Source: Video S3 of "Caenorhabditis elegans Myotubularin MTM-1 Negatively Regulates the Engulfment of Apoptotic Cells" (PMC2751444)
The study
The authors ask what the lipid phosphatase MTM-1 does in the clearance of apoptotic cells in C. elegans embryos, by comparing embryos given mtm-1 RNAi with embryos given control RNAi.

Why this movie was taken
According to its caption it is the control RNAi case, in a ced-6(qx17) embryo, a weak loss-of-function mutant with a mild engulfment defect. Green is CED-1::GFP (ced-1 promoter), a transmembrane phagocytic receptor made in engulfing cells, used here to mark engulfing-cell membrane around a dying cell. The arrow marks the cell corpse followed. Single-panel confocal time-lapse; embryos were mounted at the pre-comma or comma stage and z series had 1.0 µm steps. It is not stated whether each frame is one section or a projection. Frames were collected every 1 min according to the caption (18 frames in the file); no clock or scale bar is visible in the first and last frames.

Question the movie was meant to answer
How does the CED-1::GFP signal around the arrowed cell corpse behave over time, and how long does it last?

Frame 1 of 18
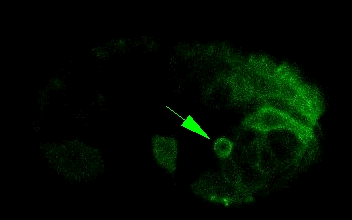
A neighbouring cell has already wrapped the arrowed corpse: CED-1::GFP forms an apparently closed ring around a dark centre, somewhat weaker on the side away from the strongly labelled outer layer, and it stands out from the faint membrane signal nearby. The dark centre fits a dying cell that does not make the receptor itself, bounded by the engulfing cell's membrane. Whether the cup has sealed into a phagosome cannot be told from this view. Wrapping began earlier: a companion control movie ends on what appears to be this same view, after the receptor has gathered from a patch into a closed oval that then rounds up.

In C. elegans there are no professional phagocytes, so neighbouring cells eat the dying ones. From other work, CED-1 recognises the corpse, clusters at the contact and signals through the adaptor CED-6, while CED-2/CED-5/CED-12 activate the Rac CED-10 to drive actin-based pseudopods. After internalisation, retromer returns CED-1 from the phagosome to the plasma membrane [PMC3656144]. Phosphoinositides such as PI3P help control these steps, and MTM-1 is a phosphatase that removes the 3-phosphate.

Here MTM-1 should be intact and CED-6 only weakened, so this is the baseline: how long CED-1 stays around the corpse when engulfment is mildly impaired. Elsewhere, expression is uneven. Cells toward one end of the embryo carry the strongest signal, some outlined at their membranes, while much of the other half is nearly dark, so the engulfing cell's own body is hard to identify.

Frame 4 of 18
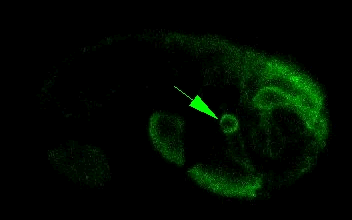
The engulfing cell keeps CED-1 on the membrane around the corpse throughout these roughly 3 minutes. The CED-1::GFP ring stays at nearly the same diameter and shows no lasting loss; its small dip at frame 2 is shared by much of the embryo. The receptor is not spread evenly, though: the side away from the strongly labelled outer layer is weaker in all of these frames, most clearly at frame 3, and that contrast eases again at frame 4. So neither receptor removal nor corpse shrinkage is visible yet, and a one-sided ring can come and go without loss. The membrane may still be completing closure, or a newly sealed phagosome may not yet have shed CED-1. Weak CED-6 function could prolong either state, but this movie alone cannot show that.

Faint CED-1-positive lines run from the ring toward the strongly labelled flat cell at the embryo's edge. They could be the flanks of the engulfing cell, though they might equally be the borders of other cells. That flat cell and the isolated one beside it look broader and brighter now, while the corpse and surrounding tissue shift position. Embryo movement or a changed focal plane explains this more readily than a burst of new receptor synthesis.

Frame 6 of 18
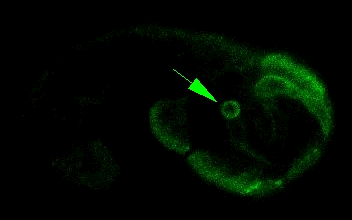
The engulfing cell still holds CED-1 all the way around the corpse, now about 5 minutes into the recording. The CED-1::GFP ring keeps its outer size and stays closed, even when much of the rest of the embryo dims at frame 5. Its rim looks slightly thicker and its dark centre smaller at frame 6, but a section off the corpse's equator would do the same, so this is not evidence of digestion. The receptor has not begun to leave, so sealing or the first step of maturation is probably still pending.

The faint CED-1-positive lines below the corpse recur in all three frames and move with it, joining into a strand toward the embryo's edge. That modestly strengthens the idea that they outline the engulfing cell, though ordinary cell borders remain possible.

At the edge, the flat cell now nearly meets the labelled cells further round, with bright spots near the junction. Cell spreading could do this, but so could continued embryo movement through the focal plane.

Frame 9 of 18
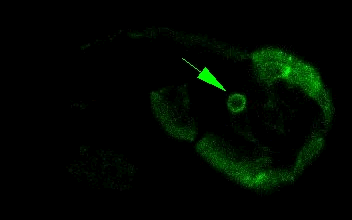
The engulfing cell still keeps CED-1 around the whole corpse about 8 minutes into the recording, so the receptor has not yet been cleared from this membrane. The CED-1::GFP ring looks smaller and uneven at frame 7 and blurred at frame 8, but by frame 9 it is again crisp and closed, with its earlier diameter and a wide dark centre. That recovery supports reading the thicker rim at frame 6 as a focus effect, and it argues against corpse shrinkage so far. Retention fits either a cup that has not sealed or a phagosome that has not started removing CED-1; the ring alone cannot separate them.

The faint CED-1-positive lines below the corpse weaken by frames 8 and 9, so they add no further support for tracing the engulfing cell's body.

Among the strongly labelled cells nearby, a curved membrane outline seen through frame 8 gives way to diffuse signal with a bright spot at frame 9. Cells moving through the focal plane probably explain this, although local membrane rearrangement is possible.

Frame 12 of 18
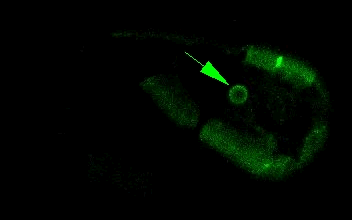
The engulfing cell continues to hold CED-1 around the entire corpse at about 11 minutes, so the receptor has still not been removed from this membrane. The CED-1::GFP ring stays closed and keeps its outer diameter; it is as bright as at any earlier time at frames 10 and 11, and most even around its circumference at frame 11, with only a small fall at frame 12 when the labelled cells toward the embryo's edge dim too. Haze inside the ring makes its rim look thicker at frames 10 and 11 and is less marked at frame 12. Similar thickening reversed earlier, so it probably reflects focus rather than receptor moving inward or digestion starting. The long plateau fits slow closure or delayed maturation, either of which weak CED-6 function could cause.

The faint CED-1-positive lines below the corpse return at frames 10 and 11, then nearly vanish. They remain candidate flanks of the engulfing cell.

Among the strongly labelled cells, the bright spot noted at frame 9 now reads as a short bar across the layer, probably a contact between two neighbours, where both membranes add signal. This makes local membrane rearrangement less necessary as an explanation.

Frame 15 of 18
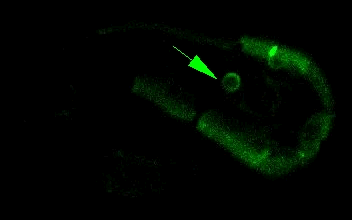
The engulfing cell still holds CED-1 around the corpse at about 14 minutes, but the ring has dimmed slightly and is again uneven. Through frames 13 to 15 the CED-1::GFP ring falls to roughly three quarters of its brightest level and stays stronger on the side facing the labelled cell layer with the bright contact, while its diameter barely changes. The weak side is the one that was already weakest in the first minutes, when the contrast at frame 3 was about as strong as it is at frame 15 and then eased. The one-sidedness is therefore not clearly new, and a tilted corpse or a slowly turning embryo could bring it back. Removal of CED-1 from a sealed phagosome remains possible, but the outer cells dim somewhat over the same frames, so little of the loss is specific to this membrane. The weak arc need not be an opening in the cup, since faint signal still traces it.

The contact between neighbours stays bright. Beside it, a small curved membrane outline shows at frames 13 and 15 and is indistinct at frame 14. It could be a cell border or membrane around another corpse; its coming and going probably reflects focus.

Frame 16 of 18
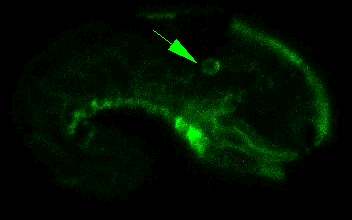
The engulfing cell shows strong CED-1 on only one side of the corpse at about 15 minutes, but this view is a poor test of receptor loss. The CED-1::GFP ring is dimmer and remains traceable as a faint outline, with a bright patch on the side facing the outer labelled cell layer. The corpse keeps its diameter and is not measurably flatter than before, so it is not shrinking. Receptor leaving a sealed phagosome could produce this pattern, but so could a corpse cut at a different level or tilt.

The second reading is at least as likely, because nearly every other structure changed too. The embryo's concave, probably ventral, side now appears, lined by a beaded CED-1-positive strip and very bright cells, the bright contact is gone, and a haze now fills cells that were dark. Such wholesale change within one nominal minute points to a new focal level or embryo rotation, not tissue remodelling, and the same shift would change the ring's contrast. Whether CED-1 is truly leaving cannot be settled from this frame.

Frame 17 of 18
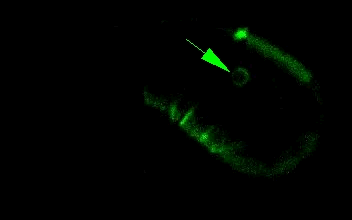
The engulfing cell has less CED-1 detectable around the corpse at about 16 minutes, but how much has actually left the membrane is uncertain. The bright patch of frame 16 is gone, and the CED-1::GFP ring is thin and grainy, at roughly 40% of its brightest level, slightly stronger toward the outer labelled layer and faintest on the opposite side. The corpse keeps nearly its earlier diameter, so no digestion is evident.

Much of the dimming is not specific to this membrane: signal from the embryo's interior has almost vanished, the labelled area of the outer cells is about half what it was at frame 15, and the view has changed again. The outer cells that remain in view are still about as bright as before while the ring is only just visible, which fits some real loss but equally a section that misses much of the corpse's rim. Removal is not complete, since a faint outline still surrounds the corpse.

Bright bars now cross the labelled strip on the far side of the embryo from the earlier bright contact. One lies about where two flat cells were separated by a dark gap up to frame 15. The two cells may now be touching there, or the new plane may cut through a contact that lay above or below the gap.

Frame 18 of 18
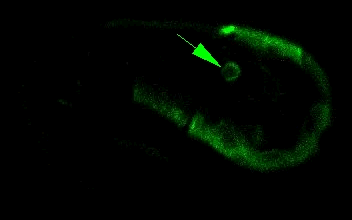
The engulfing cell still has CED-1 around the corpse when the movie ends, at about 17 minutes. The CED-1::GFP ring is again traceable almost all the way round and clearly brighter than at frame 17, though weakest on the side away from the outer labelled layer. The outer cells come back into view at the same time, so the recovery probably reflects focus or embryo rotation rather than fresh receptor recruitment.

The ring remains fainter than during its plateau, at about 60% of its brightest level at frames 10 and 11, while the outer cells are about as bright as they were then. Uniform bleaching therefore explains this less well than gradual CED-1 removal from a sealed phagosome, but a deeper or tilted corpse could contribute. The corpse keeps its diameter, so digestion is not evident. The bright bar persists where the dark gap separated two flat cells, which strengthens the reading of a contact between them.

CED-1 therefore persists here for at least 17 minutes, with neither its arrival nor its disappearance captured. Whether MTM-1 changes that duration requires the mtm-1 RNAi comparison.

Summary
In C. elegans, neighbouring cells eat dying cells. From other work, CED-1 recognises the corpse and signals through CED-6, CED-10 Rac drives the pseudopods, and retromer returns CED-1 to the plasma membrane after internalisation [PMC3656144]. In this ced-6(qx17) control RNAi embryo, an engulfing cell had already wrapped the corpse at time zero, as shown by a closed CED-1::GFP ring around a dark centre. From 0 to about 11 minutes (frames 1–12), it kept CED-1 around the corpse at nearly constant diameter, apart from brief changes that reversed and probably reflect focus. The side away from the outer labelled layer was usually the weaker one from the start; the ring was brightest at frames 10–11 and most even at frame 11. From about 12 to 14 minutes it dimmed to roughly three quarters of that level and became one-sided again, it was faintest at 16 minutes, and at 17 minutes a nearly complete ring remained at about 60%. Gradual receptor removal from a sealed phagosome could explain this, but the embryo seems to turn throughout, the view changed abruptly at frame 16, and some of the dimming reversed. The corpse did not clearly shrink. Weak CED-6 function may have slowed closure or maturation, though nothing here tests that.

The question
The movie answers this partly. CED-1::GFP surrounds the arrowed corpse in every frame, so it lasts at least 17 minutes at the stated interval. For comparison, CED-1::GFP stays about 8 minutes on corpses in wild-type embryos in other work [PMC9388098]. Frames 1–12 show a persistent ring, frames 13–15 a mild, one-sided dimming, frames 16–17 a faint ring in a changed view, and frame 18 a partial recovery. The total duration is unknown, because the ring has not disappeared by frame 18. Its start appears to be in the companion control movie, Video S2, which ends on the same view as frame 1 and shows a closed outline about 4 to 5 minutes before; that would make the total at least about 21 minutes, although the two captions give different intervals (1.5 and 1 minute). The rate of loss is uncertain, since focus, rotation and depth could all contribute. In the mtm-1 RNAi movie, Video S4, the CED-1 ring forms, turns into a filled patch and is no longer distinct by 6 minutes. That points to a shorter stay without MTM-1, but it is one corpse of each kind, in different places and views, and measured durations from many corpses are needed.

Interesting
1. CED-1 is weaker on the side away from the outer labelled layer both early (frames 1–5) and late (frames 13–15, 17–18), and nearly even around frame 11. The engulfing cell might hold more receptor or extra membrane on one side, or a tilted corpse might present one side more sharply as the embryo turns. Confidence in the asymmetry is moderate, in any cause low. Full z stacks with a second plasma-membrane marker and a PI3P sensor would test this.

2. The corpse keeps its diameter while the ring fades. Receptor loss may precede digestion, or the phagosome may not yet have matured. Constant size is fairly secure; the order is not. Longer imaging with RAB-5, RAB-7 and lysosomal markers would place both events.

3. Flat outer cells, perhaps epidermal, carry strong CED-1 and show bright bars across their layer (for example frame 12). In frames 17 and 18 another bar lies where a dark gap had separated two flat cells on the opposite side of the embryo, so these cells may have come into contact, or the plane may have changed. The bars are probably neighbour contacts where two membranes add signal, but receptor could be enriched there. Confidence is moderate for contacts and low for enrichment or for new contact. A junction marker and mosaic CED-1::GFP labelling would distinguish these.

